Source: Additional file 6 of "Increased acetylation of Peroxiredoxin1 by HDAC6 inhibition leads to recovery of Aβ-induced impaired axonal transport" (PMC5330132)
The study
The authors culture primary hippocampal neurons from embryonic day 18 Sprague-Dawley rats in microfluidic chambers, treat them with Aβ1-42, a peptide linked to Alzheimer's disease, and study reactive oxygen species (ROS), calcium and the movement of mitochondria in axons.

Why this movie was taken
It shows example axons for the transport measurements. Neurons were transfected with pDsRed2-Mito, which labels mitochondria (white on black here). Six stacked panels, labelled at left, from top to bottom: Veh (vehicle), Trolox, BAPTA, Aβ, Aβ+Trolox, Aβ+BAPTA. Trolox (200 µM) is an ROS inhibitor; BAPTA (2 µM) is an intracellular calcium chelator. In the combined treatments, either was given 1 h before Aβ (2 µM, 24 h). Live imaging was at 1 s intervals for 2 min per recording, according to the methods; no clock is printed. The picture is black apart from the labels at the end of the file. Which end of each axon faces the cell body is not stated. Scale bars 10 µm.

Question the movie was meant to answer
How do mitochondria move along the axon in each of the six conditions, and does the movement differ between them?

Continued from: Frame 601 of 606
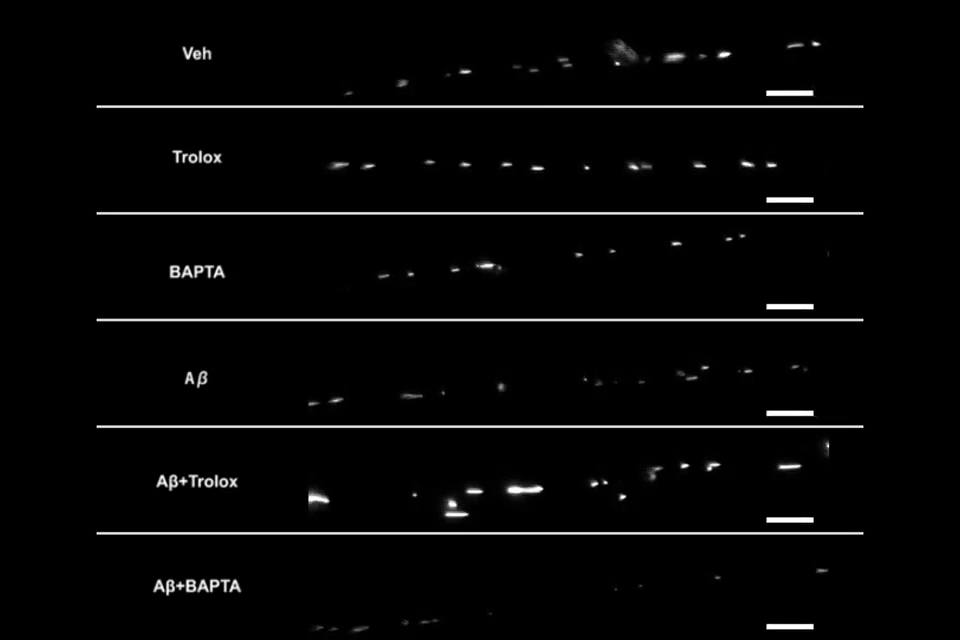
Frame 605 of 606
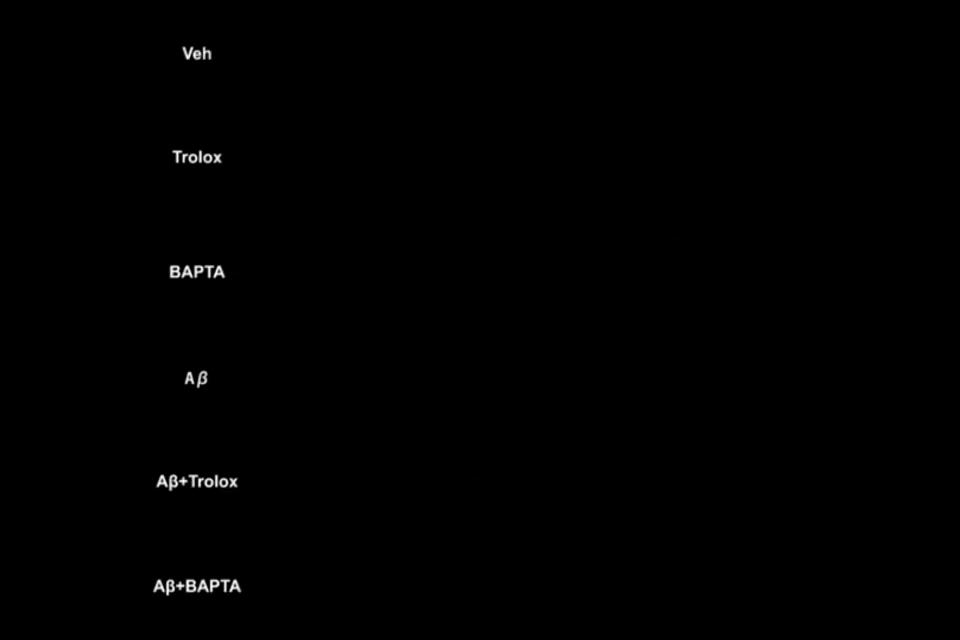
The axons show no further behaviour here: the recording has ended, and the mitochondrial signal disappears from all six at once, together with the scale bars, so this is not bleaching, loss of mitochondria or cell death. The last evidence on transport is therefore the preceding frame, where every axon, including the Aβ one, still held separate, labelled mitochondria.

Over the whole movie, the Aβ axon kept its mitochondria but nearly all stayed within about 1 µm. One exception shuttled over about 7 µm past its neighbour, at motor speed in places, and ended less than 1 µm from where it began, which points to transport that is started but not sustained rather than missing organelles. Mitochondria in both pretreated Aβ axons made repeated directed runs, with longer ones under BAPTA and many large, still bodies under Trolox. This is consistent with ROS and calcium both contributing to the arrest, probably by affecting motors, adaptors or anchoring. In fly neurons, ROS slows mitochondria largely by raising calcium [PMC5436889], but this movie cannot say whether the two signals are ordered that way here.

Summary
Axons use mitochondria for local ATP supply and calcium buffering. In other work, kinesin and dynein move them through Miro and TRAK adaptors, while anchors hold many in place. The image changes every fifth frame, about 121 images in all, which matches one 2 min recording at 1 s intervals (0.2 s per frame).

All six axons began with spaced mitochondria (frame 1). By frame 31 (about 6 s), vehicle, Trolox and BAPTA axons were moving some of them in both directions, while others stayed parked. Two vehicle mitochondria crossed about 40 and 70 µm to the end of the imaged stretch at a steady 1.1 µm/s (out by frames 191 and 367); Trolox and BAPTA runs were more often broken by pauses. Both pretreated Aβ axons showed directed runs by frame 61 (12 s). In Aβ+BAPTA one mitochondrion advanced about 40 µm by frame 367 (73 s), at about 0.6 µm/s overall; the axon fell quiet by frame 525 (105 s) and had resumed by frame 601 (120 s). Aβ+Trolox moved small mitochondria, including one that ran about 15 µm between frames 31 and 121, around large, mostly still bodies. In the Aβ axon nearly everything stayed within about 1 µm; one mitochondrion shuttled over about 7 µm and returned. All signal then vanished because the recording ended (frame 605).

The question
The movie answers partly. Movement clearly differs between these example axons: mitochondria travel repeatedly in vehicle, Trolox and BAPTA, hardly at all in Aβ, and again in Aβ+Trolox and Aβ+BAPTA. Frames 1, 91, 367 and 447 show the Aβ pattern nearly unchanged while the others rearrange; frames 191 and 601 show the long runs in Aβ+BAPTA. This fits Aβ impairing transport through ROS and calcium, and an Aβ deficit in such cultures has been measured independently [PMC3425572]. The arrest is not absolute: another Aβ example axon in the same study, with wild-type Prx1 (the other movie), has a mitochondrion that travels about 20 µm. With one axon per condition and no statistics, the movie cannot establish rescue, its extent, or which drug works better. Unknown polarity leaves anterograde and retrograde effects unresolved, and neither ROS nor calcium is seen.

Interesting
In the Trolox, BAPTA and pretreated Aβ axons, moving mitochondria often pause beside parked ones, then leave (frames 121–191, 447), whereas the two long vehicle runners pass several parked ones without slowing. Neighbours may mark local stopping cues, such as calcium or ADP, or crowding, to which some cargoes respond. I am confident of both behaviours, unsure of the cause. Comparing stop sites with randomised positions, alongside calcium imaging, would test it.

Parked organelles do not block the track. The vehicle runners cross them at constant speed, and in BAPTA larger mitochondria overlap small ones that stay put, then emerge beyond them (frames 367, 525). I am confident for vehicle and fairly confident for BAPTA, where fusion and division remain possible. Photoactivating the matrix of single mitochondria would show whether contents mix.

In the Aβ axon, one mitochondrion shuttles past its neighbour and back, covering about 7 µm in roughly 5 s (frames 235–261) and nearly 4 µm in about 3 s later (frames 535–551). The speed suggests motors that engage but let go, or that are pulled back by an opposing motor or tether; the movement is clear, the mechanism a guess. Syntaphilin knockdown should release the anchored mitochondria, whereas restoring motor coupling, for example with calcium-insensitive Miro, should lengthen such runs if coupling is lost.

